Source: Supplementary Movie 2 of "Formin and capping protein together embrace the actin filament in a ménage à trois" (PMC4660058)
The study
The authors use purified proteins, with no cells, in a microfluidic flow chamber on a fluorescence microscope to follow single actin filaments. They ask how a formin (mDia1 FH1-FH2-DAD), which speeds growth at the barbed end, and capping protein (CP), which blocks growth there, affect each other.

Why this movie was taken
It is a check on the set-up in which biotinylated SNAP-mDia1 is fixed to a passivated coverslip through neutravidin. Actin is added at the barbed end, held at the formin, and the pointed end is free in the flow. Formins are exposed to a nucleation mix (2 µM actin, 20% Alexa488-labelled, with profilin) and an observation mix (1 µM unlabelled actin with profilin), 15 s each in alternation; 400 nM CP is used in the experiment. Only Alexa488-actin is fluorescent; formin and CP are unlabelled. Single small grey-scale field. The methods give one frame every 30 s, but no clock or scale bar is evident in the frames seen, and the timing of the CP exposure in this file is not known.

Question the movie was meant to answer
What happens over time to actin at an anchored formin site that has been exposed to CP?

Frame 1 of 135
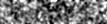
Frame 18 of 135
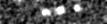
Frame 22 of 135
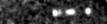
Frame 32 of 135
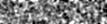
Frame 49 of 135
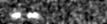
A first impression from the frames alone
Two long arrests while still tethered, separated by a brief burst of growth. Seen: three labelled segments hold position from about frame 9 to 19, shift downstream together by frame 22 with spacing kept, then hold again to about frame 30. The free end keeps swinging, so the filament is not stuck flat. Inference: capping protein joining the mDia1-held end, leaving and rejoining explains stop, restart and stop without loss of the filament. This would mean the two proteins can share an end rather than exclude each other. Unmarked interruptions of actin supply are the main alternative.

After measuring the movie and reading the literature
Capped filament pauses, regrows, then pauses again
One actin filament held by a surface-fixed formin stops growing twice with one short spurt between and is then lost, a sequence the paper itself marks on this same movie and explains by capping protein joining, leaving and rejoining the formin-held end.

The event is real, in the one filament present. Three labelled stretches move away from the anchored formin at about 6-8 px per frame until frame 8, hold within about 0.3 px for frames 9-19, advance together by 10.6 px by frame 22, and hold again to frame 30. The gaps between stretches do not change, so unlabelled actin was inserted at the formin. The free end swings, so the filament is not glued down. A last rigid step of about 2 px appears in frame 31, and the filament is gone in frame 32.

Two artefacts needed excluding. First, labelled and unlabelled flows alternate, so a growing filament can look still, each stretch landing where its neighbour was. This happens in the later filament: profiles match the next position better in 19 of 21 comparisons. In the arrests this is so in only 1 of 18 and 2 of 16, and no stretch was added upstream. Second, the background stayed put across the 10.6 px advance (best shift 0), so the stage did not jump.

What the movie cannot show is the cause. CP is unlabelled, no neighbour is in view to test synchrony, and there is no matched control without CP. The cause comes from the paper. Supplementary Fig. 7b is a kymograph of this movie with the period of actin plus CP marked over the episode, and its legend lists the same events: paused by capping, resumes because CP fell off, capped again, detached, renucleated. Figs 1 and 2 quantify the capped complex and its two exits over many filaments. In Movie 1 labelled formin stays at the stopped end and moves on at restart. A sister paper describes an mDia1-driven filament interrupted twice by labelled CP, with growth resuming after the first.

One measurement sits awkwardly. At the stated 30 s per frame, the first wait and both pauses are long for the published rates (chances 0.035, 0.063 and 0.105); at 15 s they are ordinary (0.19, 0.25, 0.32). A chosen example or a shorter frame interval would explain this; I cannot tell which, and give no durations in seconds.

The first reader's observation and explanation both stand, but both are the authors' own, already plotted and labelled. The only unreported detail is the step in frame 31, and one frame cannot separate a second restart from the start of release. New interest is low.

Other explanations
1. Actin supply interrupted by unmarked flow switching, about 5%. For: synchrony cannot be tested, and the pauses are long for the published rates. Against: the authors mark continuous PA+CP; no labelled segment was added.
2. Stroboscopic illusion, under 1%. It does occur in the later filament, but only 1 of 18 and 2 of 16 comparisons favour it in the arrests.
3. Stage or crop drift, under 1%: background best shift 0 px across the 10.6 px move.
4. Sticking to glass or formin slippage, about 2%. Against: free end swings, spacing kept.
5. Spontaneous stop or photodamage, about 2%. PMC4660045 reports occasional stops of mDia1 ends without CP; a stop that restarts fits less well.

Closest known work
PMC4660058 (source; opened): same filament, same events, same explanation.
PMC4660045 (Bombardier et al. 2015; opened at keyword passages): legend of its Supplementary Movie 5 says mDia1 growth was 'interrupted twice' by labelled CP, first resolved by CP leaving and growth resuming, the second time by mDia1 sliding away. Differs: both proteins labelled, no mention of surface-anchored formin in the passages read.
PMC10326068 and PMC11117073 (not opened; abstracts): later work on twinfilin and IQGAP1 at such ends.
Left as new: nothing beyond the unexplained 2 px step in frame 31.

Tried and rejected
Aliasing: rejected for frames 9-30, upheld for frames 54-61. Drift: rejected. A cruder texture-persistence measure separated the cases only weakly (0.94-0.95 versus 0.86-0.91) and was not relied on. Automated green-spot tracking in Movie 1 jumped to noise or the overlaid CP symbol in several frames (11, 19-21, 24), so only stable stretches were used. The tracker lost frames without a filament (r 0.36-0.54 at frames 32-34), as it should. Search for spontaneous mDia1 pauses without CP gave no closer match. Kinetic agreement at 30 s per frame was tested and is poor to moderate, so my earlier statement that the rates fit is withdrawn.

